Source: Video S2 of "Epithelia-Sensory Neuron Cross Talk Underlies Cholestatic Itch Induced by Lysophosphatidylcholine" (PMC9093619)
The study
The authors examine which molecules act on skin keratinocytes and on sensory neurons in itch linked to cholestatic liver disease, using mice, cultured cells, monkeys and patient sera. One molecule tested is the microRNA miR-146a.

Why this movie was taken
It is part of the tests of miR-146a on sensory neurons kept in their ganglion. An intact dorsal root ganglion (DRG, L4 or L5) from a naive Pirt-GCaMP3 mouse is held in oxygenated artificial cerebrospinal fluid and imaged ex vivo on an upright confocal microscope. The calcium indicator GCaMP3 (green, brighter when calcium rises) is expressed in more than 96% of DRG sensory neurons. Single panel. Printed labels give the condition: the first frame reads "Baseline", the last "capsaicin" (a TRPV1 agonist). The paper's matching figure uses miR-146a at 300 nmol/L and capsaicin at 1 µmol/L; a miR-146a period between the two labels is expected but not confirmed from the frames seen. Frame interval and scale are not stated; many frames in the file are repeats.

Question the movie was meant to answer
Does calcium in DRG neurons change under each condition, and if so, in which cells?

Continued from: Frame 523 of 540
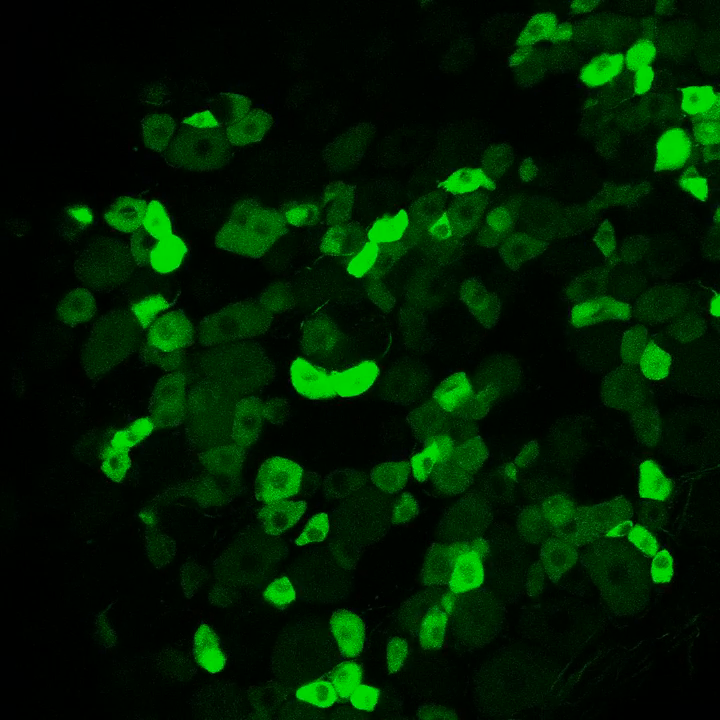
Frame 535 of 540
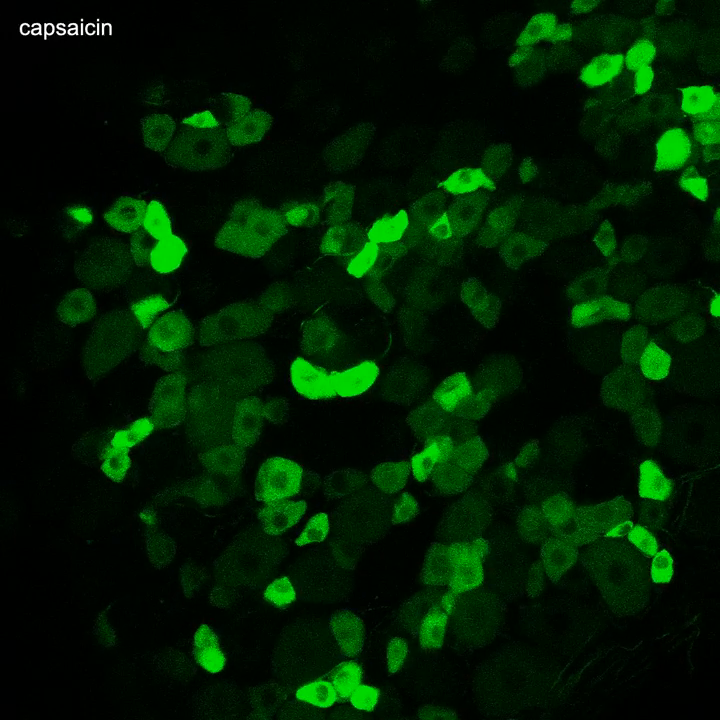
Recovery continues in a few neurons while most hold their calcium, and no new cell clearly joins. A soma in the lower middle dims slightly, then drops sharply to nearly the level of the cell pressed against it. A neuron just above the lower-margin cluster falls over both steps, most in the first, and a small round central cell fades evenly over the two. The differing time courses suggest that entry ends at a different moment in each cell, through TRPV1 desensitisation or the end of a spike burst, before pumps, exchangers and mitochondria clear the load.

The capsaicin label still applies and no washout is marked, though the label does not measure drug concentration. The curved pair, the central pair and the lower-margin cluster stay bright, so their calcium has not visibly recovered by this point, and whether it would is unknown. The large neurons remain near rest. Capsaicin thus gave the clearest selective response, whereas the miR-146a response, staggered over spontaneous activity, is suggestive without a vehicle control.

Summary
Each DRG soma reports its own calcium balance through GCaMP3: channel opening or spikes admit calcium, and pumps, exchangers and probably mitochondria clear it. Times are frame numbers, since the real interval is unknown; the file shows about 90 distinct images, each repeated about six times, and its condition labels blink throughout.

At baseline (1–145), most neurons rested while a few small ones fired or admitted calcium independently. Around the miR-146a label (157), only a few small neurons rose, the strongest of them already active at baseline. About eight quiet cells then rose together by 163, and small and medium neurons joined one by one through 217. From 283 to 433, recruitment and clearance overlapped, and some baseline-active cells returned. Rapid ligand-gated entry followed by firing could explain this, but the frames show neither receptor nor spikes.

By 439, under capsaicin, dozens of small and some medium neurons rose nearly together, as expected from TRPV1 opening. More joined through 469. By 523–535 many had partly recovered, some late joiners earliest, while others, including the curved pair, stayed near saturation. Large neurons remained near rest throughout.

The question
Partly answered. Capsaicin is clear: between 433 and 439, calcium rises in many small and some medium neurons, while large neurons and several small ones do not respond. With the late joiners, roughly 50 somata rise strongly, and about 30 of these had been neither active at baseline nor clearly recruited under miR-146a. For miR-146a, calcium rises in a smaller, changing subset of small and medium neurons, roughly 30 that were quiet at baseline (163, 217, 355), exceeding the baseline activity seen in 73 and 145. Causation remains uncertain because spontaneous transients continue, the first joint rise coincides with a shift of the tissue, and no vehicle control is shown. The subsets overlap: the pentagonal soma near the right edge is bright from 163 to 355, clears by 427 and is bright again at 439, and most miR-146a-period recruits with room to brighten rise under capsaicin. The overlap is incomplete: the right member of the curved pair responds only to capsaicin, and a spindle-shaped neuron toward the right, bright since 163, does not rise at 439.

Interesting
1. A few small neurons are active before any drug (73, 145). Dissection injury might raise their excitability, or some may be natural pacemakers. The activity is certain; its cause is not. Testing: compare in vivo imaging with ex vivo ganglia, and add tetrodotoxin or sodium-channel blockers.

2. Capsaicin sensitivity does not predict the miR-146a-period response, even between touching neurons. In the curved pair the left cell loads calcium at 163–217 and recovers, while the right cell stays dim; at 439 both saturate. Equal access to the bath is likely, so a second factor, such as a different receptor or excitability, probably limits the earlier response. TLR7 is one candidate, but one study places it in the ganglion's glia and macrophages rather than its neurons (PMC8447680). I am sure of the difference, unsure of the reason. Testing: reverse the drug order, use scrambled RNA and TLR7 or TRPV1 knockouts, then identify responders by in situ hybridisation.

3. A thin process curves around the large dim soma above the curved pair and is visible under capsaicin (439, 535). It could be a neuron's coiled initial axon or a fibre passing by, carrying calcium near a quiet neighbour. Focus shift may help reveal it, so confidence is low. Testing: fill single cells, reconstruct stacks, and image the fibre quickly during capsaicin.

